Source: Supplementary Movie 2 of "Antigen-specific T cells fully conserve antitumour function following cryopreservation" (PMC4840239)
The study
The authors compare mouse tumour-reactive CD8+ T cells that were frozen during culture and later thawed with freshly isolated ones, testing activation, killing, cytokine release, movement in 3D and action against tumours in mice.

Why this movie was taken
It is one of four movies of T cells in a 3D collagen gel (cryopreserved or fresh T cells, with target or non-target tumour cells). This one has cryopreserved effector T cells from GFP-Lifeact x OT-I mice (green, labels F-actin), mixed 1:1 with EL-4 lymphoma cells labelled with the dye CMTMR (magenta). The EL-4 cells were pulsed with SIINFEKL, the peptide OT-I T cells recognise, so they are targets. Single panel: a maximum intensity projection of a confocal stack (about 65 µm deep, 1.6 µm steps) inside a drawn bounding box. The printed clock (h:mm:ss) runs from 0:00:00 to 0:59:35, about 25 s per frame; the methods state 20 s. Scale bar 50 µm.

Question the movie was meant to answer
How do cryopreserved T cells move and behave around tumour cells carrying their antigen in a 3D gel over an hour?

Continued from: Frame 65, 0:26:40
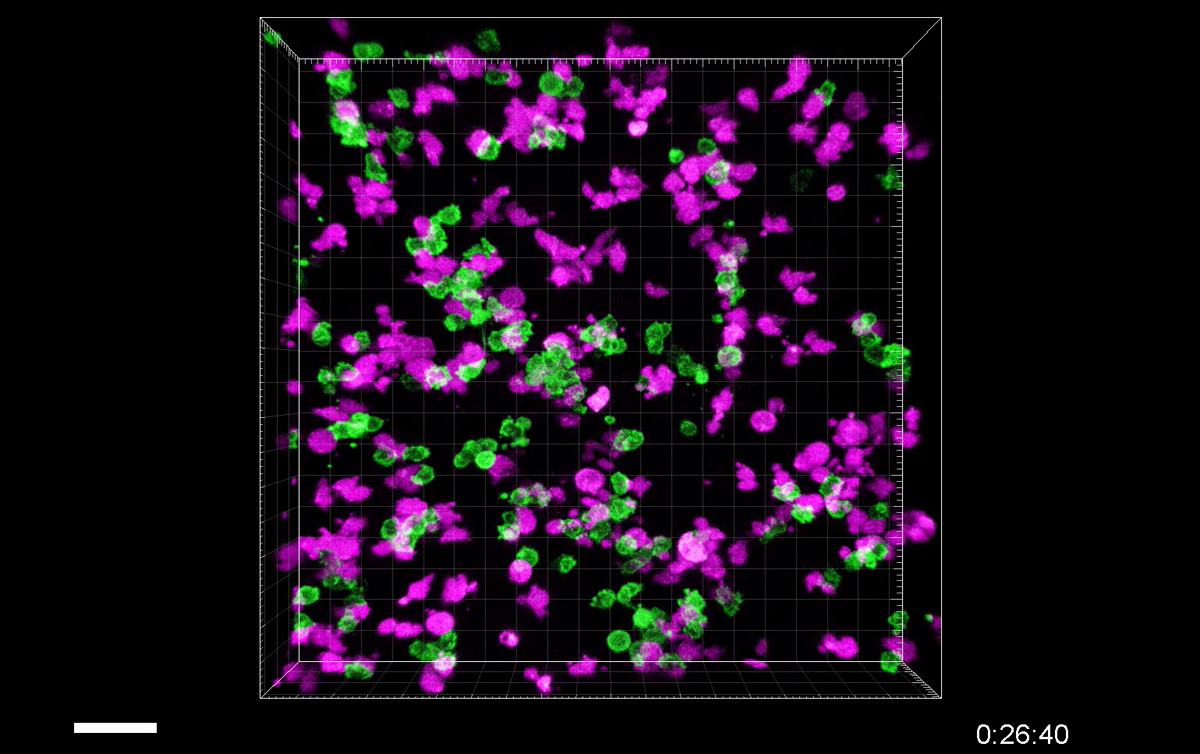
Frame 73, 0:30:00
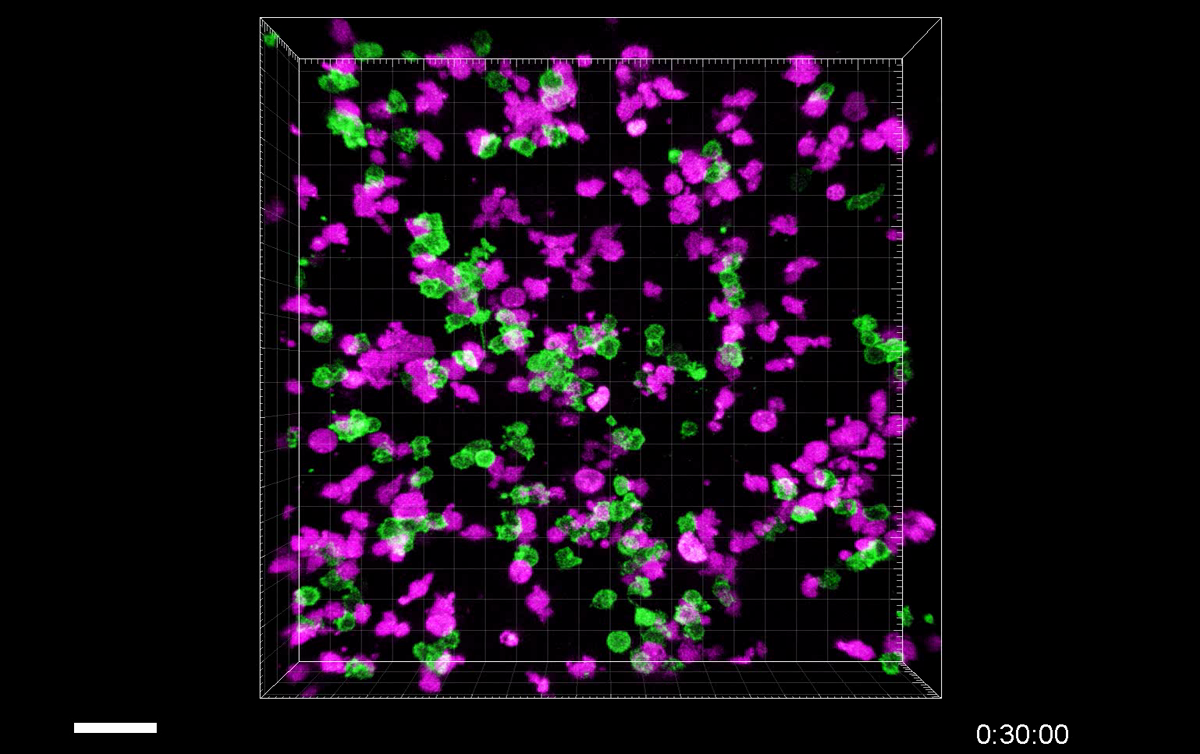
The thawed T cells are mostly sustaining local contacts, but two show that they can search. The T cell that left the upper-left group reaches the separate EL-4 group by about 0:27:05 and stays against it, overlapping its edge, to the end. At the right edge, another leaves its compact shape, elongates and ends roughly 20 µm away with no EL-4 cell against it. That is about 6 µm per minute, so neither the gel nor cryopreservation prevents migration; contact probably restrains many of the others.

At the left of the central cluster, the T cell that formed a crescent now overlaps its target's CMTMR signal, from about 0:27:55. It probably spread over or slid across the EL-4 cell. The thin Lifeact-labelled strand beside it lasts throughout, fitting a membrane tether. In the upper-left group, T cells close back over the recently exposed EL-4 cell, so its fading signal could be covering and not death.

The lobed EL-4 mass right of the central cluster now looks more separated into small, rounded lobes. This is the best candidate so far for blebbing, but several overlapping cells could look alike, so killing remains unproven.

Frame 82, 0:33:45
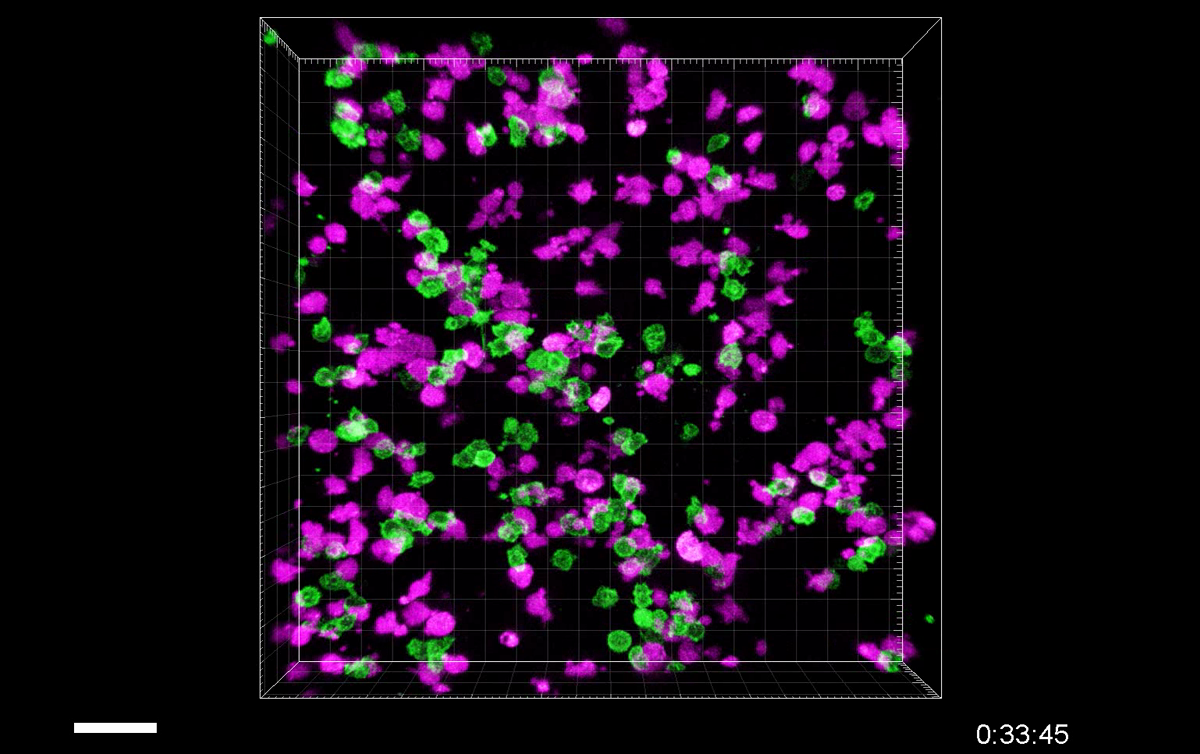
The thawed T cells are making new close contacts while free crawling stays intermittent. Near the upper-right corner, an elongated T cell beside an EL-4 cell draws over it by 0:30:50 and still overlaps it about three minutes later, as expected of capture by receptor signalling and LFA-1 adhesion, although overlap in depth remains possible. Near the top centre, another T cell changes from lying flat to standing upright along an EL-4 group, probably by extending its actin-rich front.

The crawler at the right edge shortens into a compact cell by about 0:31:40 and stays nearly in place, with no EL-4 cell visible against it. Stopping and rounding alone therefore do not prove antigen arrest. In the upper-right group, one T cell separates slightly and elongates while its neighbour stays on EL-4 cells.

The lobed EL-4 signal right of the central cluster gathers into a brighter, more compact mass with small lobes at its edge. This weakens my reading of progressive breakup; condensation of a dying cell or regrouping of live cells could explain it, so killing remains unproven.

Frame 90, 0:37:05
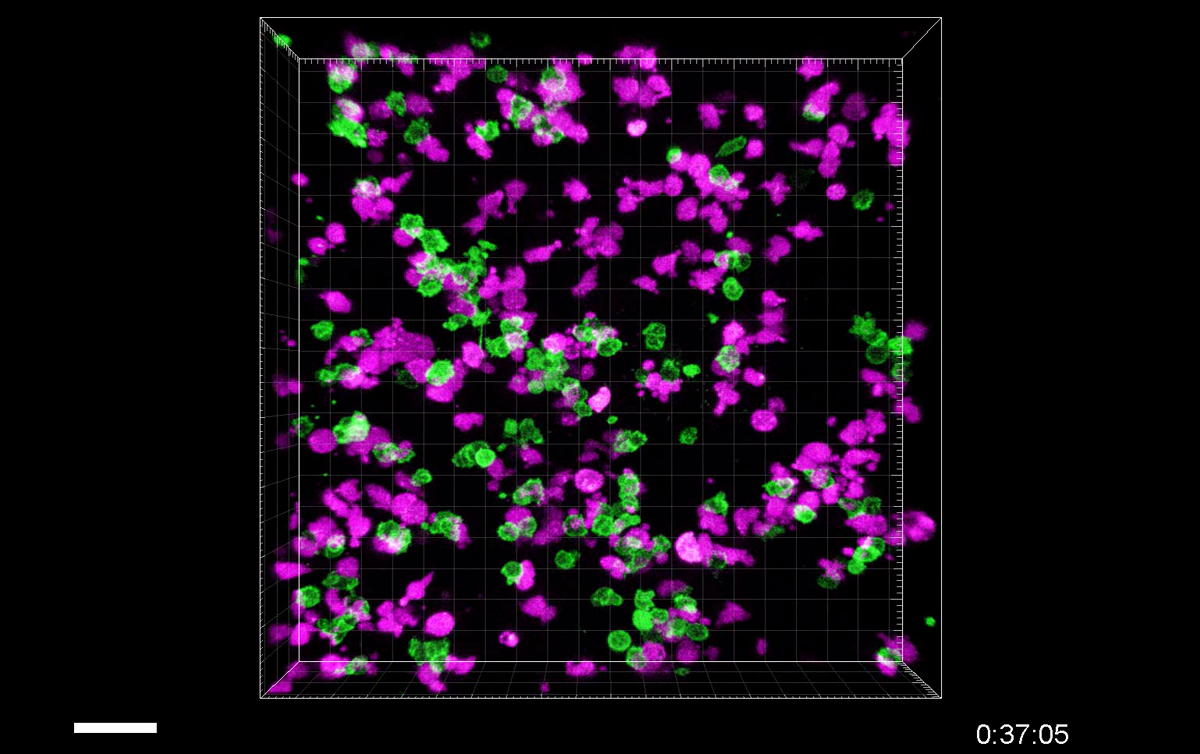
The thawed T cells are still trading one contact for another at short range. Near the top centre, the T cell that had stood upright along the EL-4 group moves roughly 10 µm further onto it, ending as a Lifeact ring over EL-4 signal by about 0:35:50 and still there at 0:37:05. This fits crawling followed by spreading on a target, but overlap in depth could look the same.

Left of the central cluster, a stretched T cell withdraws from one EL-4 cell and rounds up over another, probably by contracting its cortex after releasing adhesion. The upper-right T cell that had separated stretches further and drifts slightly with no target against it, so it remains polarised. Unattached EL-4 cells move too: two that touched above the central cluster pull apart.

The EL-4 mass right of the central cluster opens again into several rounded lobes beside T cells. Its reversal from compact to lobed revives blebbing as a possibility, but regrouping live cells could also do this, so killing remains unproven.

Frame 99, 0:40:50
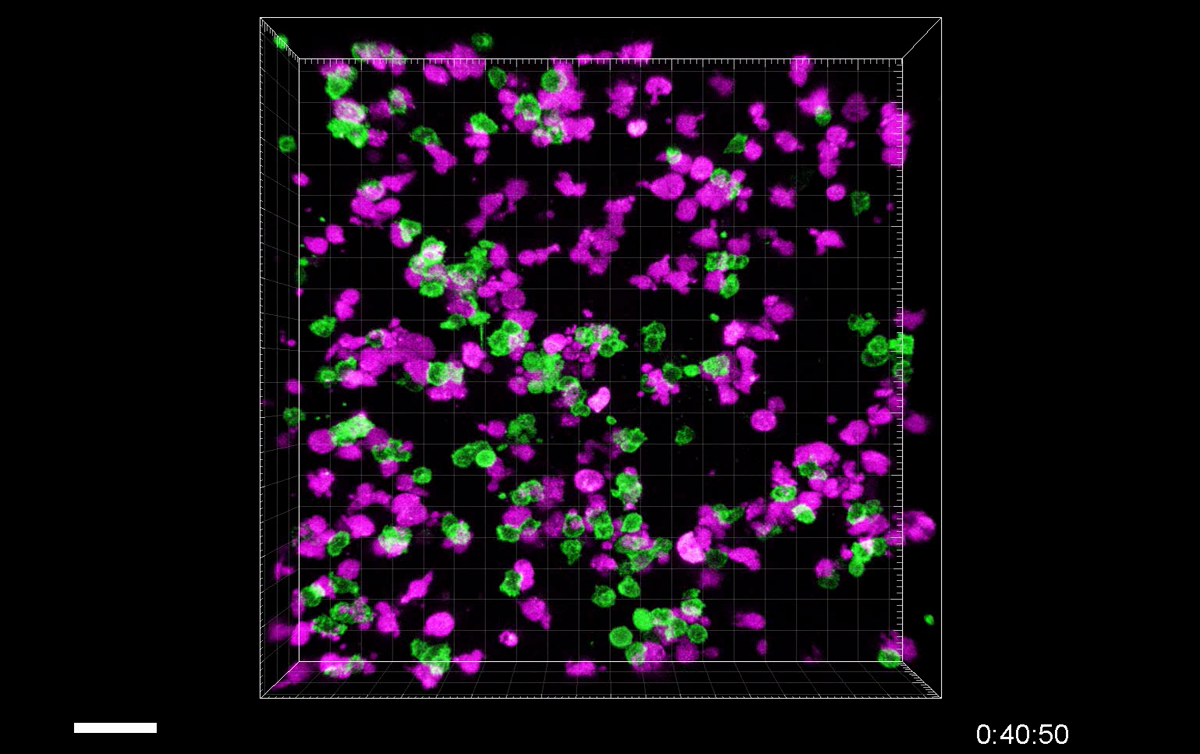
The thawed T cells continue to break and remake contacts locally, while some holds last. Right of centre, the T cell whose Lifeact outline has covered an EL-4 cell since about 0:22:30 stretches sideways late in the interval, reaching toward a small T cell, yet it stays over its target. It is probably sending out a protrusion while adhesion keeps its body in place. The T cell that crossed from the upper-left group now forms a ring over EL-4 signal in the group it reached, as expected of search followed by engagement, though depth overlap could look the same. Within the upper-left group, a T cell closes over a bright EL-4 cell by 0:39:10 and remains there.

The polarised upper-right T cell meets an EL-4 cell at about 0:38:45, shortens and stays beside it to the end. Either cell could have closed the gap, and about two minutes of contact cannot separate capture from scanning.

In the chain just right of the central cluster, small rounded CMTMR-labelled lobes lie along the T cells from the start of the interval and shift as those cells move. Perforin and granzyme delivery could produce such apoptotic blebbing, but this may be EL-4 signal uncovered from beneath the T cells, and no lytic event is resolved.

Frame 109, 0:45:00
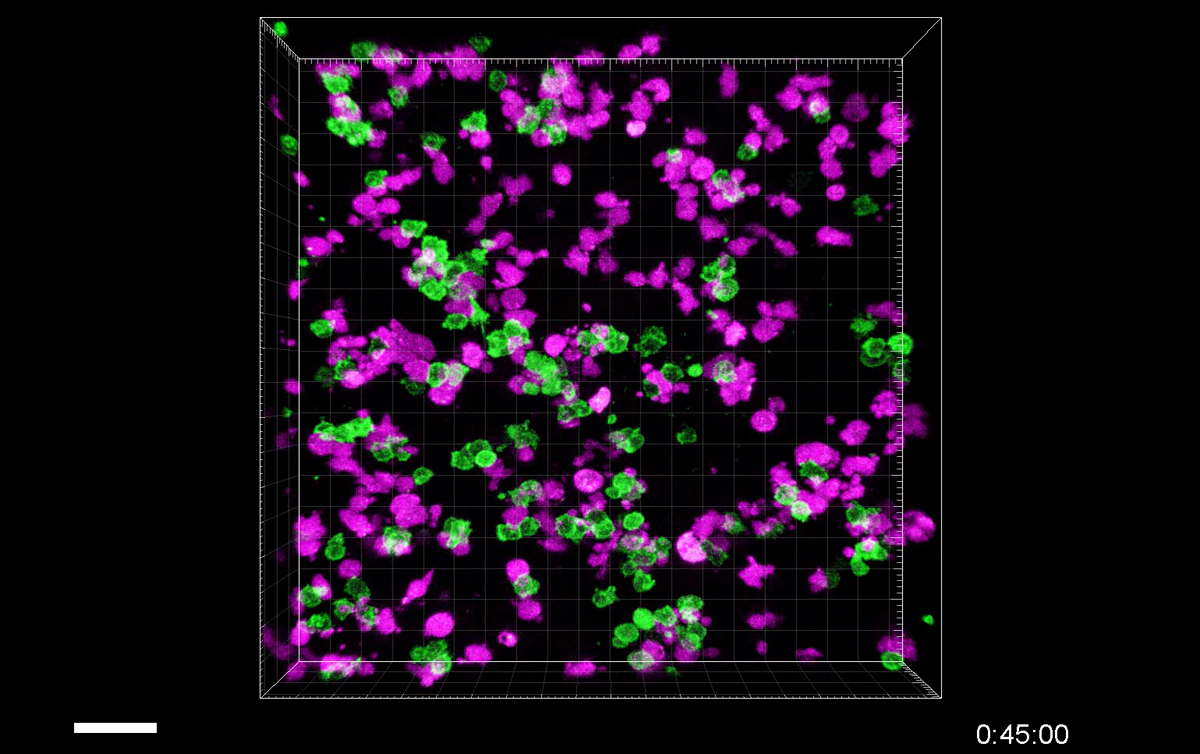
The thawed T cells are holding their targets through changes of shape. Right of centre, the T cell that had stretched toward a small T cell draws back by about 0:42:05 without leaving the EL-4 cell it has covered for some 20 minutes, and from 0:42:55 it shows a ring-like Lifeact cortex there. The stretch was therefore probably a transient protrusion made while adhesion held. Other EL-4 cells close in around the pair.

The polarised upper-right T cell also keeps its target: its signal overlaps the EL-4 cell from about 0:42:05 to 0:44:10, then it draws into a compact cell still touching it at 0:45:00. After more than six minutes of contact, this resembles arrest on a target more than a passing scan, although both cells drift together.

The small CMTMR-labelled lobes beside the chain right of the central cluster persist, but they do not clearly multiply or lose dye. Farther right, the lobed EL-4 mass with T cells against it stretches out one lobe from about 0:44:10. This could be a larger bleb, or a live cell protruding, so killing remains unproven.

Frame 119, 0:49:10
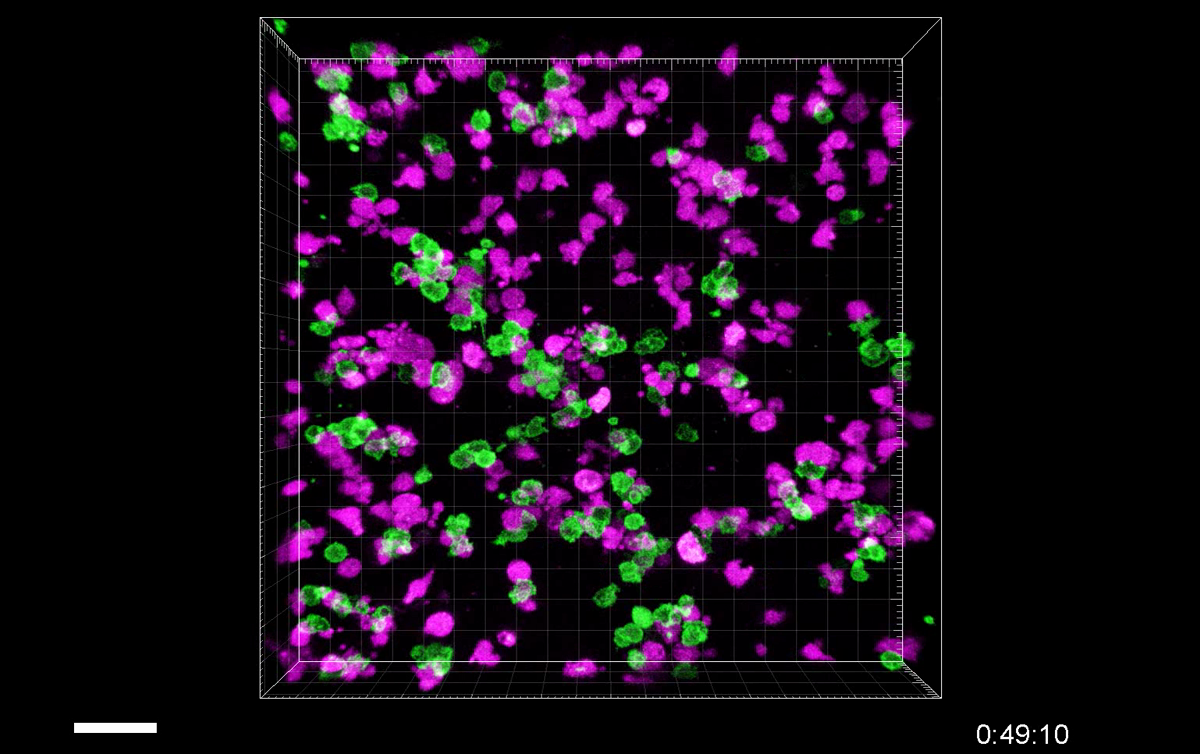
Right of the central cluster, an EL-4 mass with T cells against it now breaks apart. A lobe about 7 µm across pinches off by 0:46:40 and a second, about 6 µm across, by 0:48:20, each roughly half the width of an intact EL-4 cell, and both keep their CMTMR at 0:49:10. Apoptotic fragmentation after granule attack is the likeliest reading, but a small or partly hidden cell moving away could look similar, and no marker reports granule release or death.

Other thawed T cells shift their grip. Right of centre, the T cell that has covered one EL-4 cell since about 0:22:30 slides onto neighbouring EL-4 cells at about 0:47 and lies at their far edge by 0:49:10, its ring lost. The hold lasted about 24 minutes, and the EL-4 cell it uncovers is still labelled and whole, so long contact alone did not break up this target. The release probably came through adhesion turnover, though moving EL-4 cells may have pulled the pair apart.

In the upper-right group, a ring still overlies EL-4 signal, and the polarised T cell nearby remains against EL-4 cells. Near the right edge, a T cell without a visible target narrows and drifts roughly 10 µm, so slow, polarised movement continues away from targets.

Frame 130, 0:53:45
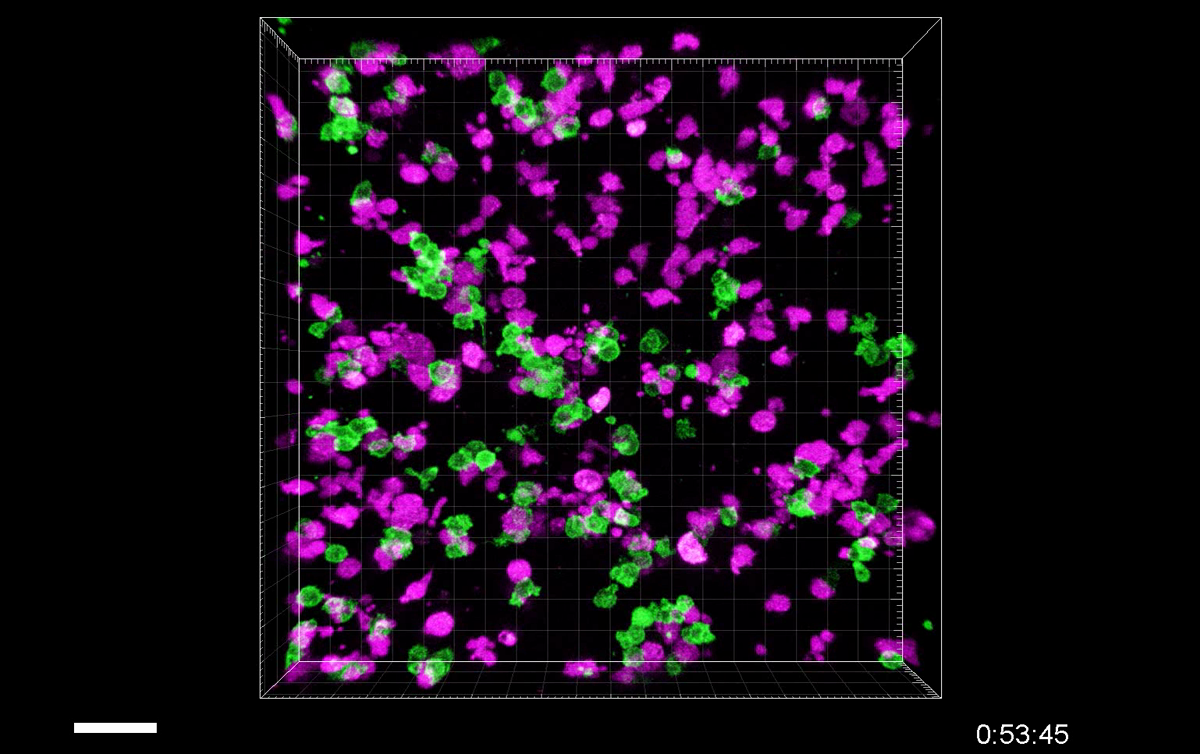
The thawed T cells are trading old holds for new ones, and one T cell moves to join another on nearby targets. Just below the central cluster, an elongated T cell closes roughly 20 µm by about 0:51:40, then compacts against its neighbour over EL-4 signal, consistent with actin-driven crawling followed by adhesion.

In the chain right of that cluster, T cells shift to one side and leave several small, separate CMTMR-labelled lobes exposed beside them. Farther right, the bodies that pinched off an EL-4 mass stay rounded, separate and labelled. Together these strengthen apoptotic fragmentation, probably through granule attack, but no delivery or dye release is resolved, so killing remains probable at best.

Other holds end: in the group above and to the right, the T cells lose most of their EL-4 overlap by 0:52:55, and one trails a thin tail as an intact EL-4 cell lies apart. The upper-right ring shifts after about 0:50:50 and becomes compact at a new spot. In the large lower cluster, T cells still encircle EL-4 cells, suggesting shared engagement.

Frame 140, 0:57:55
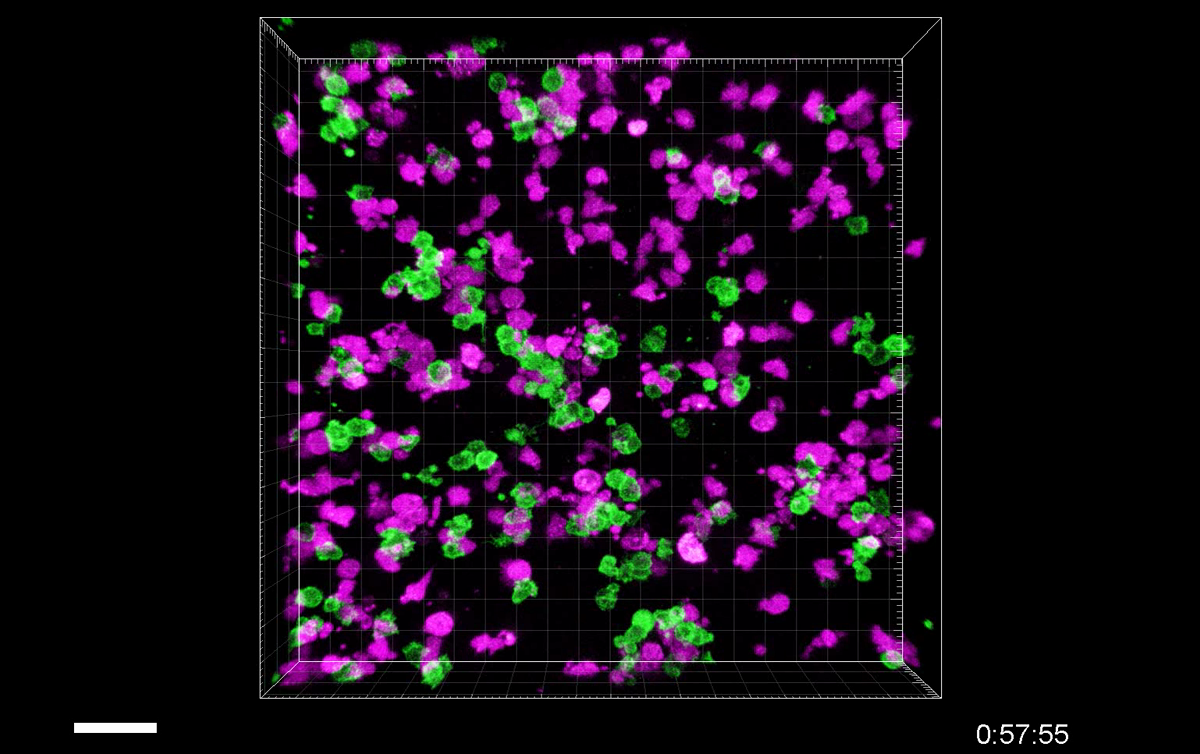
The thawed T cells are still engaging targets near the end of the hour. In the upper-right group, a T cell at the edge of the EL-4 cells pushes further onto them, and its Lifeact cortex overlaps their CMTMR signal in a bright ring by 0:57:55. Just above and to the right, another T cell becomes a crescent around EL-4 signal. Both fit actin spreading over a target, though depth overlap could mimic it.

The T cell that trailed a thin tail compacts from about 0:54:35, leaving a small Lifeact-labelled fragment behind. This looks like rear retraction, perhaps with membrane shed as adhesions released. Right of centre, a small, round Lifeact-labelled body, a small T cell or a fragment, drifts roughly 10 µm toward the EL-4 group by 0:55:50 and then stays.

The CMTMR-labelled lobes beside the central cluster persist without clearly multiplying, so killing there remains probable at best. Unattached EL-4 cells keep moving and changing shape, so many targets remain alive.

